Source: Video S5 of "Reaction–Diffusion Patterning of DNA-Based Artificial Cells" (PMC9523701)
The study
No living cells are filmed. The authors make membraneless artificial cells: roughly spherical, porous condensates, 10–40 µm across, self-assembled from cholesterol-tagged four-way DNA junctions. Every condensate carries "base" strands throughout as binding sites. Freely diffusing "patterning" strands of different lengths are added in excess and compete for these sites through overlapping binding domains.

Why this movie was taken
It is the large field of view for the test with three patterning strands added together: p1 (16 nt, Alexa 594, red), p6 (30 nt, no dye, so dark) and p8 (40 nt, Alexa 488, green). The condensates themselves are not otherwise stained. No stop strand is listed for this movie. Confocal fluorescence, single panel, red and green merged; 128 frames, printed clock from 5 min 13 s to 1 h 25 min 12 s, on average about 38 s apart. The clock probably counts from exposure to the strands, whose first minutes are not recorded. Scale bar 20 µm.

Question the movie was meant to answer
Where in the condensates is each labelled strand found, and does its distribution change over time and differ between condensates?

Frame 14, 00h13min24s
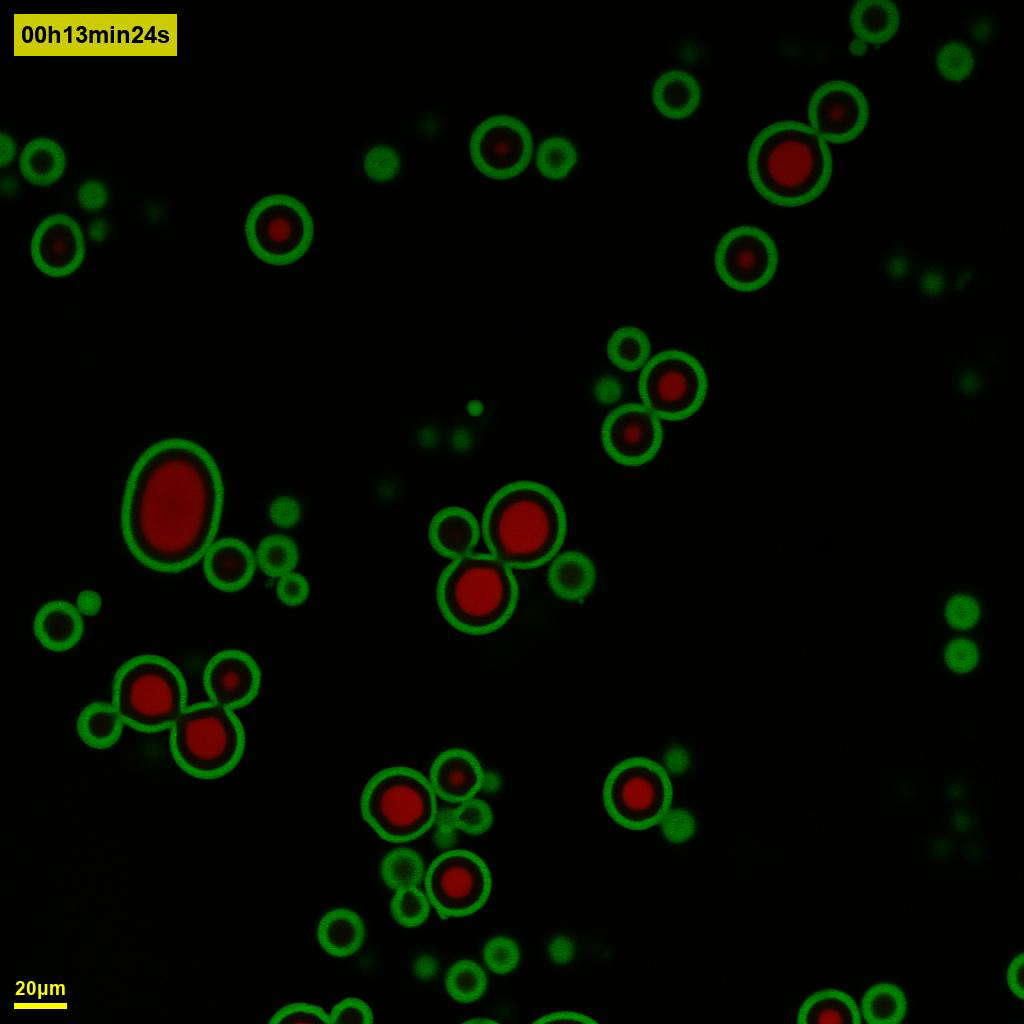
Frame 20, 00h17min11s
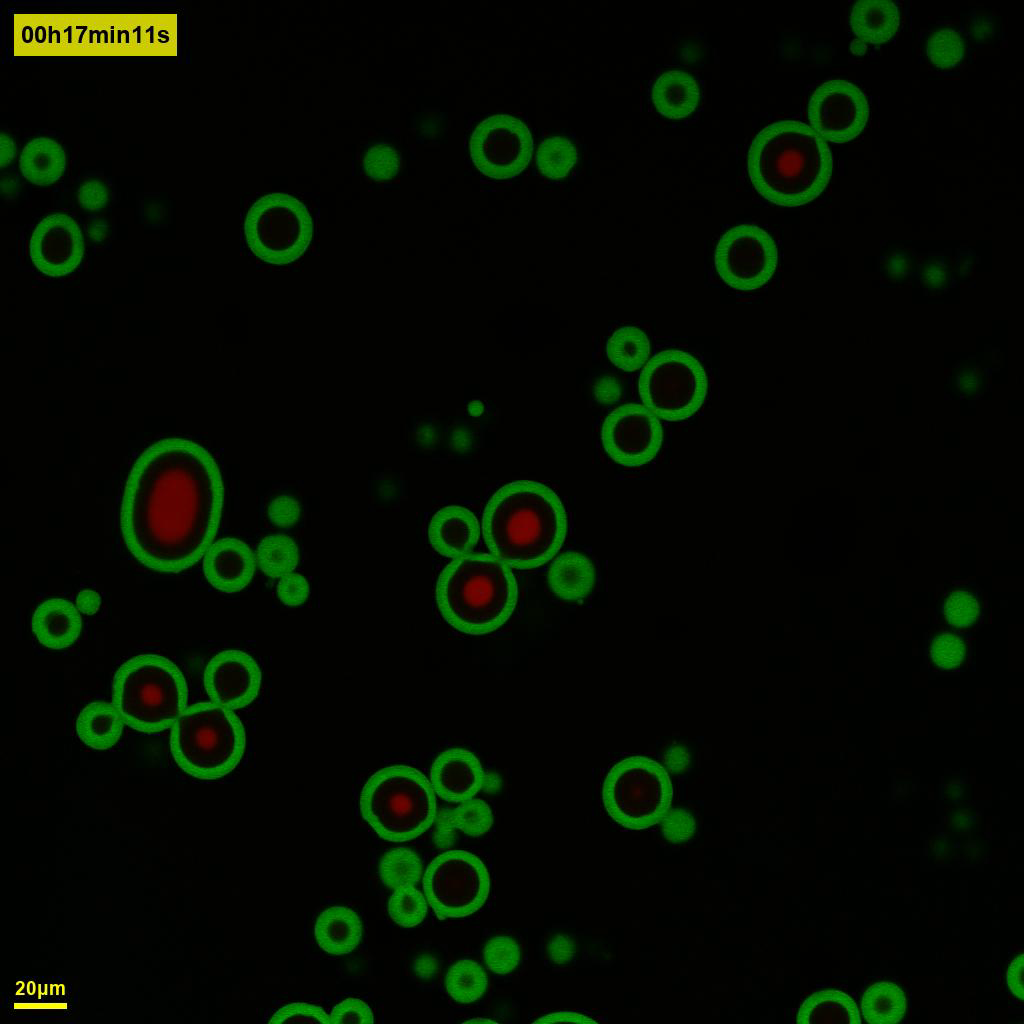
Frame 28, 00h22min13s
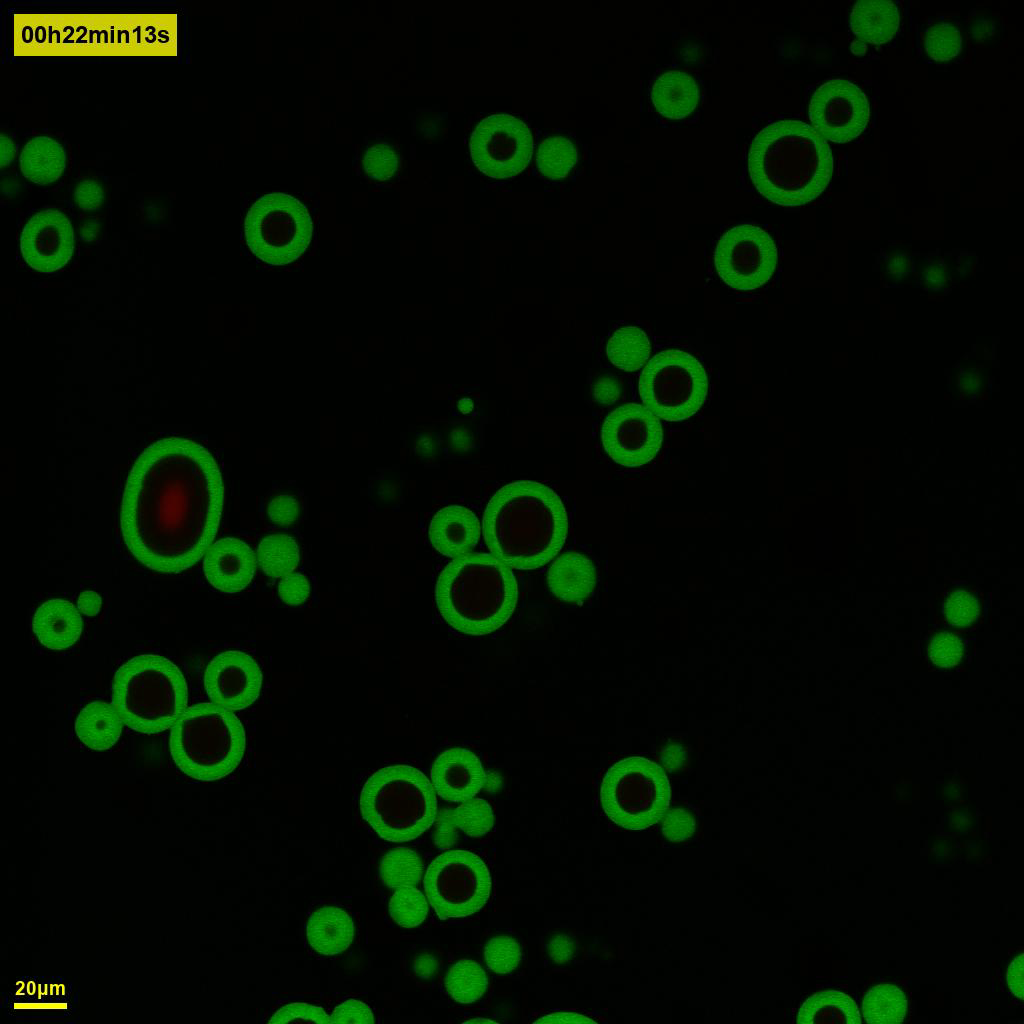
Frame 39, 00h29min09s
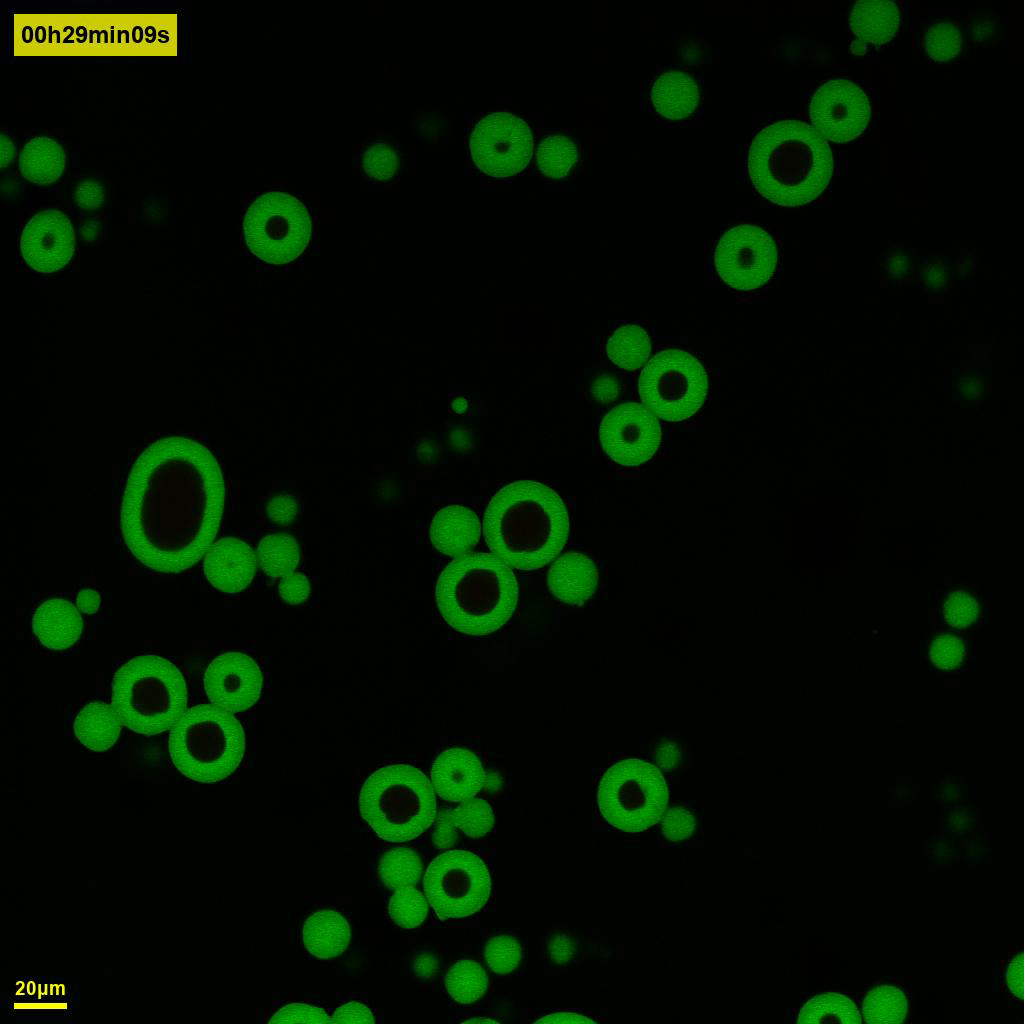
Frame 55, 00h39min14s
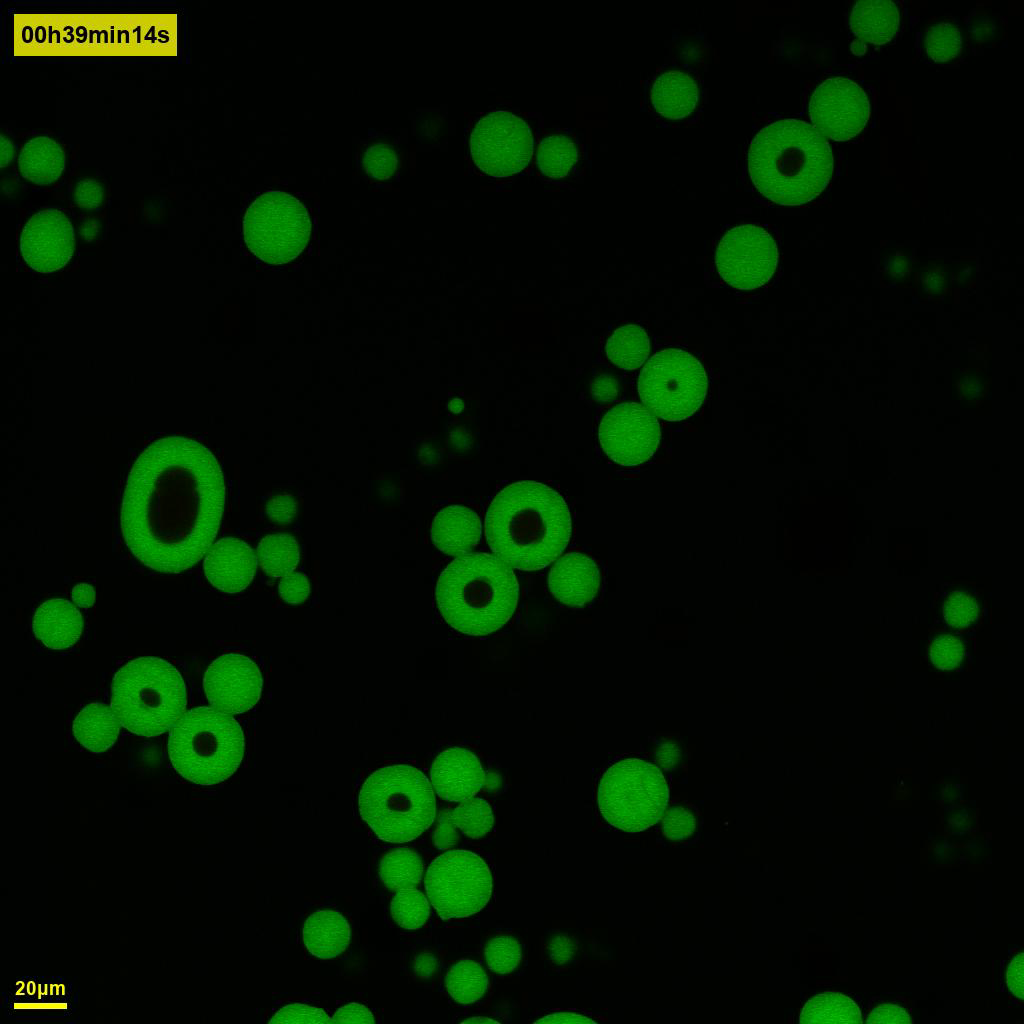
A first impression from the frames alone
Seams appear in the p8 phase but are not evident while p1 fills the same place. Frames: at about 13-17 min the p1 core of the oval is smooth and covers the place where the dark line later lies. It shows no line there, and its retreating edge has no notch. The same seems true of the p1 disc in the upper central sphere. From about 29 min the p8 front has small indentations at that level of the oval. It bridges the core there at about 51 min, and a thin dark line stays to the end. Inference: the notes read these lines as old fusion boundaries, but a pre-existing gap might be expected to show in p1 and to guide p6 as well. The lines could instead be cracks that open during exchange, when a shell loaded with 40-nt strands surrounds a core loaded with shorter ones and the two may want to swell differently. Alternatively, the gaps were always there but too narrow to show in p1.

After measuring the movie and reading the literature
Late dark seams bend the p8 front early
In about 6 or 7 of 20 large DNA artificial cells in one movie, thin dark lines appear late, and in the 4 followed closely the longest strand's front was already bent at the line ends by about 14 minutes; these are more likely old joins than new cracks, but no test here can settle that.

The tests that would decide this could not be run: a stain of the DNA network before strands, 3D stacks, uncompressed red and labelled p6. What follows separates what is seen from its cause.

Seen. In this movie, 6 of 20 large condensates end with a clear narrow dark line in p8, and one more is faint. Three measured dips are 9-14%. In the oval, the only one measured over time, the line's level is first brighter than the unfilled core and later darker than the filled interior. That is what a thin path that lets strands in but holds few of them would do.

The timing in the first reading is wrong. In the four condensates followed, the p8 front was deeper at all eight seam ends than away from them by frame 15, about 14 minutes, though weakly in the upper sphere. At frame 3 only the bottom sphere exceeded the null clearly, and its notches may just follow an outline concavity that is already there. The retreating p1 edge, which is the hidden p6 front, is bent at three of eight ends; the other five are marginal or flat. At the smallest core radius both colours share, the p8 notch is deeper at all eight ends; farther out the order reverses at one end of the upper sphere. So 'clearer in p8' is confirmed, and 'absent in p1' is not.

The smooth red core proves little. In simulated recompression a 9% line nearly vanished and a 14% line fell to 2-4%.

Cause, inferred. Old boundaries remain the better explanation, at about 70%. The condensates are annealed and keep crystalline order, p8 diffuses about ten times more slowly than p1, and isolated condensates change diameter by only about 3%. Several results cut against it. Early notches would also appear if a crack opened from the surface together with p8. The oval has no outline notch and lengthens about 6% across its seam. A fused trimer in the five-strand movie has no line.

Other movies do not settle it. Lines are missing in 0 of 7 p8-only and 0 of 17 five-strand condensates, meaning none was found, but each condition is one movie, so batch and strand mix are confounded. Three more movies were uninformative.

I found no mention of seams in the passages and figures opened. The analysis selected round, separate condensates and averaged over angle. Fig. S1 and zoomed movie S6 remain unopened. The claim covers only this movie's seam-bearing condensates.

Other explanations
1. Cracks opening during exchange, alone or by widening weak joins: about 25%. For: deeper p8 than p1/p6 notch at 8 of 8 ends (innermost shared bin); the oval section lengthens from 128.6 to 135.8 px across the seam with width 91.9 to 93.4 (tilt or focus could do this); early notches fit a crack that starts at the surface. Against: frame-1 concavity in 1 of 4; isolated condensates change diameter by only -3 to +2%; no lines in 17 large five-strand condensates, where shorter strands also fill the core; SAXS lattice 26.77 vs 26.67 nm with base strand (patterning strands untested). The between-movie comparison (7 of 20 vs 0 of 17, one-sided p about 0.008 by hand; vs 0 of 7 for p8 alone, about 0.09) is one movie per condition, so batch and strand mix cannot be separated; it would also fit a cause specific to the three-strand mix.
2. Codec, scan or optical artefact as the whole cause: about 5%. Lines have different orientations and persist, and their ends bend a moving front.
3. 'No red line means no gap': rejected as uninformative below about 9-14%.

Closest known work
Nearest paper opened: PMC9523701 (the source). Same: fronts, condensates, crystalline order, slower diffusion of p8. Left as new: lines that persist after p8 filling, and p8-front indentations at their ends (4 condensates, 8 ends). No other paper was opened.
By abstract only: PMC7912653 (strand displacement changes DNA gel bead size; no seams in the abstract), PMC6138645 (strand displacement swells DNA-crosslinked gels; here size barely changes), PMC6571733 (fracture model of swelling hydrogels), PMC10044877 (DNA droplet fusion, not residual seams), PMC11736840 (arrested coalescence in emulsions). Faster transport along grain boundaries or cracks is general established knowledge, not checked in a paper here.

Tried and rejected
Centroid registration of the oval was contaminated by its neighbour; edge alignment used instead. One script failed on syntax. Row-wise notch fit lacked off-seam nulls; replaced by polar maps. Filter hits in the p1-alone and p1+p8 movies were merged borders or codec blocks. Red after frame 25 ignored: almost no signal. The oval's right red notch lies off the expected seam trace at frames 13-17 (306-309 degrees) but close to it at frames 19-21 (321-324 degrees; -0.9/-1.1 vs null -0.6/-0.7); my first report discounted it entirely, and it now counts as a weak bend.

